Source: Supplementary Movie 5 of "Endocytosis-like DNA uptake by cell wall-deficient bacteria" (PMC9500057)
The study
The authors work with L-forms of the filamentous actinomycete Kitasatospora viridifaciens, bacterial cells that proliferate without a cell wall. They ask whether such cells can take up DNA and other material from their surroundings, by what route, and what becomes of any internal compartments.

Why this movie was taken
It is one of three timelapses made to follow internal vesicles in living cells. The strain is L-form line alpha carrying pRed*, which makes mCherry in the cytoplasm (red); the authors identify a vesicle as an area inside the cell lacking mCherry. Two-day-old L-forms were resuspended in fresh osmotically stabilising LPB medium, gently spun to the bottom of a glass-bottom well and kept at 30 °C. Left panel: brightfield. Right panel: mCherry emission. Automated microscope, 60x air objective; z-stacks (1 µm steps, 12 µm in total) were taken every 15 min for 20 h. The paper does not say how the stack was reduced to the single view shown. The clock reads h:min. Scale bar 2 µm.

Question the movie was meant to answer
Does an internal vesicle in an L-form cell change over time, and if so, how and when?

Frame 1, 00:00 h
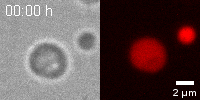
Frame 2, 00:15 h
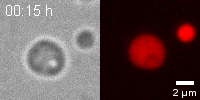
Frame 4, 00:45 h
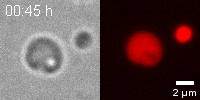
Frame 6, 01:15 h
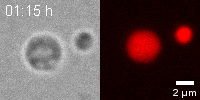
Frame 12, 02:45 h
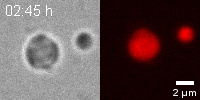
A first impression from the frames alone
Vesicle vanishes within one 15 min step as the cell narrows, but the lost volume looks too large for a 0.8 µm vesicle. Seen: the bright spot, the margin notch and most of the mCherry dip are present at 01:00 and gone at 01:15. My earlier notes put the narrowing at about 3% (brightfield) to 6% (mCherry), with total mCherry unchanged. Geometry: 3-6% off the diameter of a roughly 3.6 µm sphere is about 9-17% of its volume, equal to a sphere about 1.6-2 µm across. The bright spot is only about 0.8 µm across, or about 1% of cell volume. Also, a brighter cytoplasm at constant total follows from the smaller projected area, so it is not independent evidence for outward emptying. Inference: either the mCherry-poor compartment was much larger than its bright spot (the dip does look broader), or emptying coincided with extra water loss, or the cell was non-spherical and rolled. Outward release, inward rupture plus a separate shrinkage, and rolling all remain open. This matters because outward loss would return the cargo to the medium, whereas inward rupture would deliver it to the cytoplasm.

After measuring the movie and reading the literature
Bacterial vesicles may burst outward, not inward
In 3 of 4 events where an internal bubble vanished from a wall-less bacterium, the cell edge fell back at the bubble's site, and in 2 of 4 a dent was left there, so the contents may sometimes return to the medium rather than enter the cell as the paper assumes; no dye test of this exists.

What is missing comes first: no vesicle fluid or membrane is labelled, so where the cargo goes cannot be tested here, and the dent test came out negative in 2 of 4 events, including the movie in question.

L-forms of Kitasatospora carry fluid-filled vesicles made by infolding of the cell membrane. The paper reads their sudden loss as rupture into the cytoplasm, delivering swallowed DNA. The first reader noticed that the Movie 5 cell narrows as its vesicle goes and thought the lost volume too large.

The loss and the narrowing are real. Between 01:00 and 01:15 the bright spot goes, the mCherry dip largely fills, and area falls 8% in brightfield and 11% in mCherry, the largest drop in either series, with total mCherry unchanged. The mismatch is mostly arithmetic. The mCherry-free compartment is about 1.37 um wide, not 0.8 um, and the loss is one-sided: the far outline keeps its radius while the margin beside the vesicle falls back about a quarter of a micrometre. An asymmetric estimate gives 1.3-3 um3, against about 1.3 um3 for the vesicle.

One-sided retraction appears in 3 of 4 events in the three movies. A dent at the vesicle site follows in 2 of 4, both in Movie 7. The clearest is a neighbour that the legend does not mention: a marginal vesicle at 16:15, a dent 0.4 um deep at 16:30, shallower at 16:45, gone by 17:15. Dents that deep (over 0.2 um) occur in 3 of the 163 other contours, two of them in the Movie 5 cell before its loss.

Opening outward fits these shapes best, at about 45%. Much counts against it: Movie 6 shows no local change; Movie 5 leaves no dent; its concentration rises, which outward loss alone does not predict; the Movie 7 focal cell shrinks all round and moves about 1 um; and debris drifts over the dented neighbour, where a bright spot reappears briefly at 17:00. Inward rupture with rounding, rolling and water loss all stay open, and events may differ.

The paper reports the disruption but I found neither the shrinkage nor an outward route in it. Pancreatic endocytic vacuoles are known to go both ways; ten searches found no bacterial report. A test would load vesicles with an impermeant dye, label the membrane and image every few seconds.

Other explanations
1. Inward rupture (the paper's reading) followed by rounding-up: about 25%. For: rounding removes a bulge without volume loss; Movie 6, and the lack of a dent in Movie 5. Against: predicts unchanged volume and slight dilution; the Movie 5 edge falls inside the body's own circle, the fitted concentration rises, and 2 of 4 events leave a dent. Events may also differ from one another.
2. Rolling, collision or change of displayed plane: about 15%. For: z reduction unstated; rim softer at 01:15; Movie 7 focal cell moved; bright fluorescent debris drifts over the lower neighbour at 16:45-17:00 and a bright spot appears in its upper part at 17:00, which could be the relocated vesicle or overlying debris. Against: search for the vesicle on the optical axis in Movie 5 gives 0.07+/-0.22, 0.12+/-0.22, -0.07+/-0.21 of its volume in frames 6-8, with injected vesicles recovered at 1.07, 1.11, 0.94, though frames 2-5 give false positives of 0.3-0.6; the authors state a z-check for their events, not for the neighbour.
3. Whole-cell water loss coinciding with rupture as main cause: about 10%, likely a contributor. For: hours-long shrinkage of cell and small neighbour, rising concentration, Movie 7 far arc. Against: Movie 5 far arc unchanged.
4. Contour artefact from the bright spot: about 5%. Movie 5 mCherry agrees with BF; Movie 6 and 7 rest on BF alone.

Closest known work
Nearest opened: PMC6023832 (passages): endocytic vacuoles of pancreatic acinar cells either rupture into the cytosol or fuse with the plasma membrane and empty outward, separated with two impermeant dyes. Same two-way question; animal cells, with the dye test lacking here.
PMC9500057 (source, opened): same three legend events, read as inward release; no outline measurement.
PMC3368840 (passages) and PMC5123018 (passages): Listeria L-form vesicles are released when the mother cell collapses or bursts; here the mother cell persists.
PMC7264237 (passages): injected vacuole persists after the protoplast collapses; no vacuole emptying in passages read.
Left as new: one-sided retraction in 3 of 4 events and a transient dent in 2 of 4, in L-forms of one strain. Ten title-and-abstract searches found no bacterial report of this; that is not proof of absence.

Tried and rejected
Volume mismatch as evidence of extra water loss: mostly removed once the compartment is measured from mCherry and the outline treated as asymmetric. Opposite-side cap control: discarded, not independent. BF halo-peak size: does not show the Movie 5 step, weak in Movie 6 (-1.0%, rank 8 of 40). Dent test: negative for Movies 5 and 6, positive for both Movie 7 cells. Axial search: imperfect specificity. Movie 7 mCherry totals: contaminated by floating fluorescence. Small-neighbour sphere fit in Movie 5: saturated, unstable. Lower-neighbour residuals of about -1.1 um in a check, frames 1-6, follow the inner vesicle edge, not dents. A second dark area in the Movie 5 cell (upper right, clear by about 03:00-03:15, about 8% of volume by 04:00) was not pursued.

